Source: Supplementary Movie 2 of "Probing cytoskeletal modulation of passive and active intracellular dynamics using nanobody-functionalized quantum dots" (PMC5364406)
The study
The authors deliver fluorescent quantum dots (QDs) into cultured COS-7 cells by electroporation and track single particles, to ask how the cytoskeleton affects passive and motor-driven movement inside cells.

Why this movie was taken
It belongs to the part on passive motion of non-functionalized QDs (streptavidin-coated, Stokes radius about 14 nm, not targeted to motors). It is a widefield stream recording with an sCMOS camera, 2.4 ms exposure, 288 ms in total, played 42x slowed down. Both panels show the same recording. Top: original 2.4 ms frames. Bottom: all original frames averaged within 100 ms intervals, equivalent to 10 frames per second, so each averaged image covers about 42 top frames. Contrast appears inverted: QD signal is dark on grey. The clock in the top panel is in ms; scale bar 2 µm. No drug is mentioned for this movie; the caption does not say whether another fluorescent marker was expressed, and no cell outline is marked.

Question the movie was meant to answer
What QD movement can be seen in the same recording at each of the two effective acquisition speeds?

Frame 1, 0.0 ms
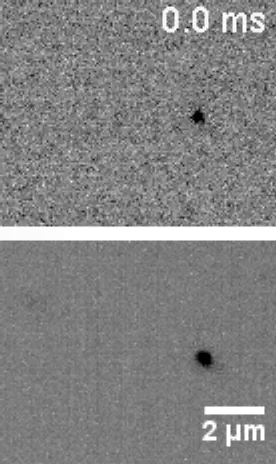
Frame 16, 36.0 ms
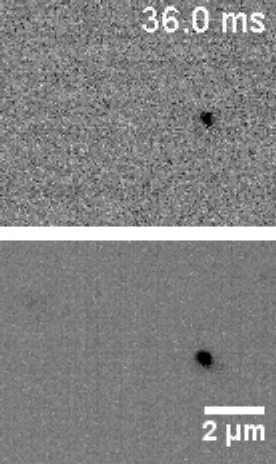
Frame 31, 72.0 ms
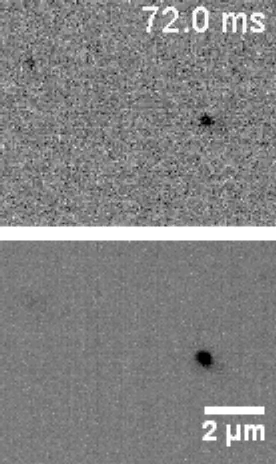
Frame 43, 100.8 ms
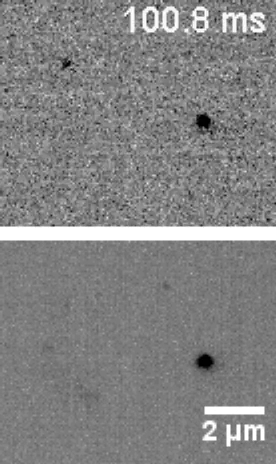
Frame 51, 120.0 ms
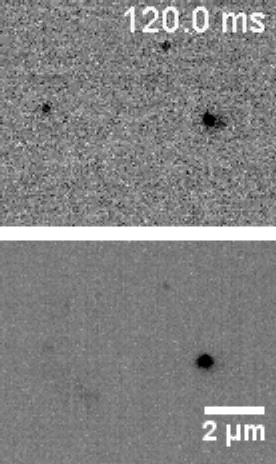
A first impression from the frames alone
The confined QD explores its small zone slowly, so it may have high local drag as well as a soft tether or pocket. Seen: the dominant QD stays within about 0.4 µm, and its position is correlated over tens of ms. It drifts to one side by about 36 ms, is displaced furthest around 120 ms, lies near the opposite side around 187-197 ms, and has partly returned by 230-288 ms. Its outline in the three averages changes orientation, as expected from slow exploration. Known: a free 14 nm probe at about 10 µm²/s would cross such a zone in a few ms, giving nearly uncorrelated positions in successive exposures. Inference: with the notes' short-time rate of about 0.2 µm²/s, the drag is roughly 50 times that of a free probe. A spread of about 0.1 µm per axis then implies relaxation over some tens of ms and a trap softer than about 1 pN/µm. An empty watery pocket or a bare QD on a soft leash would not do this. A QD attached to a larger object (vesicle, flexible filament, membrane patch), or in a dense gel, would. Distinguishing high drag from loose tethering is not in the notes.

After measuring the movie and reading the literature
A held quantum dot wanders slowly, trap unproven
One bright quantum dot that looks stuck in the cell is in fact creeping, at least about 20 times more slowly than a free dot in the same movie, inside a patch about 0.4 micrometre wide, as the paper's slow group does, and 288 ms of one dot cannot show whether it is on a leash or in a cage.

Two things limit this result from the start: it is one quantum dot for 288 ms, and the test for a trap did not reach significance.

The dominant dot is not still. Localised in 116 of 121 exposures, it wanders over 416 by 361 nm, with a spread of 87 and 80 nm per axis against an error of 8-15 nm. The path is as the first reader described. Its position stays correlated: about 0.9 after one frame, roughly 0.5 after 14 ms, 0.03-0.24 by 38 ms. Other spots do not share the motion, although each covers only a short stretch. One detail fails: the averaged outlines follow the track in one of three intervals only.

Slow local motion is well supported. A free 14 nm probe in a zone this size would lose almost all memory between exposures (0.19 simulated against 0.90 observed). The short-time D is about 0.26 µm²/s in both halves of the record. Fast spots in the same movie take steps with a mean square 22 times larger (17 pairs, probably an underestimate), and the paper's fast D is about 39 times larger. A right-hand held dot is slower still, about 0.07-0.10 µm²/s from 14 positions, so drag is not one common value.

A soft tether or pocket is not established. The trap beats plain slow diffusion only marginally (p = 0.058), and untrapped subdiffusion does equally well. The first half shows no trap at all. The small spatial spread is a hint (p = 0.02-0.08). 'Softer than 1 pN/µm' survives as an upper bound. Steps in y are heavier-tailed than uniform drag predicts, leaving room for brief sticking.

Nor does slow motion require a larger object. The authors propose that a 28 nm dot squeezes between actin pores of about 36 nm, giving slow effective diffusion; at this D one pore takes about a millisecond (inference), smooth at 2.4 ms. Membrane attachment or a filament leash remains possible: no marker or drug was used here, so cause is untested.

The paper already covers most of this. This dot's one-frame MSD falls at the slow peak and its value near 100 ms close to the slow curve, though at 10 ms it is about twice that curve. The curve rises for seconds, so slow dots on average leave such zones; Supplementary Fig. 1b shows local clusters joined by moves. Movie 1's slow dot covers about 0.3 µm in 156 ms. I found no trap analysis in the paper, but one track adds little. This is a correct sighting of an ordinary slow dot, with an interpretation that is half shown.

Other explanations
1. Free 14 nm probe in a watery pocket or on a bare soft leash (<2%): relaxation of 3 ms is 68 log units worse; one-frame autocorrelation 0.90 against 0.19 expected.
2. QD on a membrane patch or membrane protein (about 10%): such D values are common for membrane components (established knowledge). Against: latrunculin lowers the slow fraction, a population result that does not test this dot.
3. QD on a flexible filament or real soft tether (about 8%): fits, but is not preferred over untethered slow motion.
4. QD on a large free vesicle (about 3%): scaling from a 14.4 nm probe at D = 10, it would need a radius near 0.55 µm (inference).
5. Brief sticking with short flights: not excluded. Step excess kurtosis is 0.0 in x but 1.2 in y and remains 1.3 in y without frames 51-53; pooled p = 0.04. This goes against a single uniform drag. Largest step 120 nm, so long flights are excluded.
6. Stage drift or localisation noise (<3%): see drift controls, which are short.
7. Two blinking emitters in one spot: not excluded, but the path is continuous and does not switch between two points.
Rivals 5 and 7 can coexist with the best explanation.

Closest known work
Nearest, opened: PMC5364406 (source): same movie, same slow motion, same inference of a restrictive meshwork. Differs: ensemble MSD only, D_slow 0.06 against a short-time 0.26 here.
Opened: PMC5940692: single QDs in CHO cells, D and anomalous exponent per track, mobile and immobile classes; mean D 0.10 µm²/s, exponent 0.45 for PEG-coated dots. Differs in coating, size (7-12 nm), delivery and time scale; shows coating decides mobility.
Abstract only: PMC10027447, 400-fold spread of 40 nm particle diffusion in fission yeast; PMC7569880, simulated tracer about the mesh size, subdiffusion then hopping; PMC5500227, membrane proteins transiently confined by cortical actin.
Left as new: only the single-track autocorrelation and trap comparison of one QD, which is inconclusive on the trap.

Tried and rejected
First fast-spot detection used too low a threshold and found a 'spot' in nearly every frame, so its values were discarded; repeated with the threshold set by noise-only frames. Movie 1 circle tracking failed and was discarded. The AIC comparison of a check treated the start point unequally; replaced by an increment likelihood with simulated null. Right-hand QD: 14 localisations give D about 0.07-0.10 µm²/s with error 23 nm, LR 0.6; it is slow too, but about three times slower than the main QD and defocused, so it does not replicate the same drag value. Two-component models (fast rattling plus slow drift) gave no gain. Halving the record: the first half gives no sign of a trap.

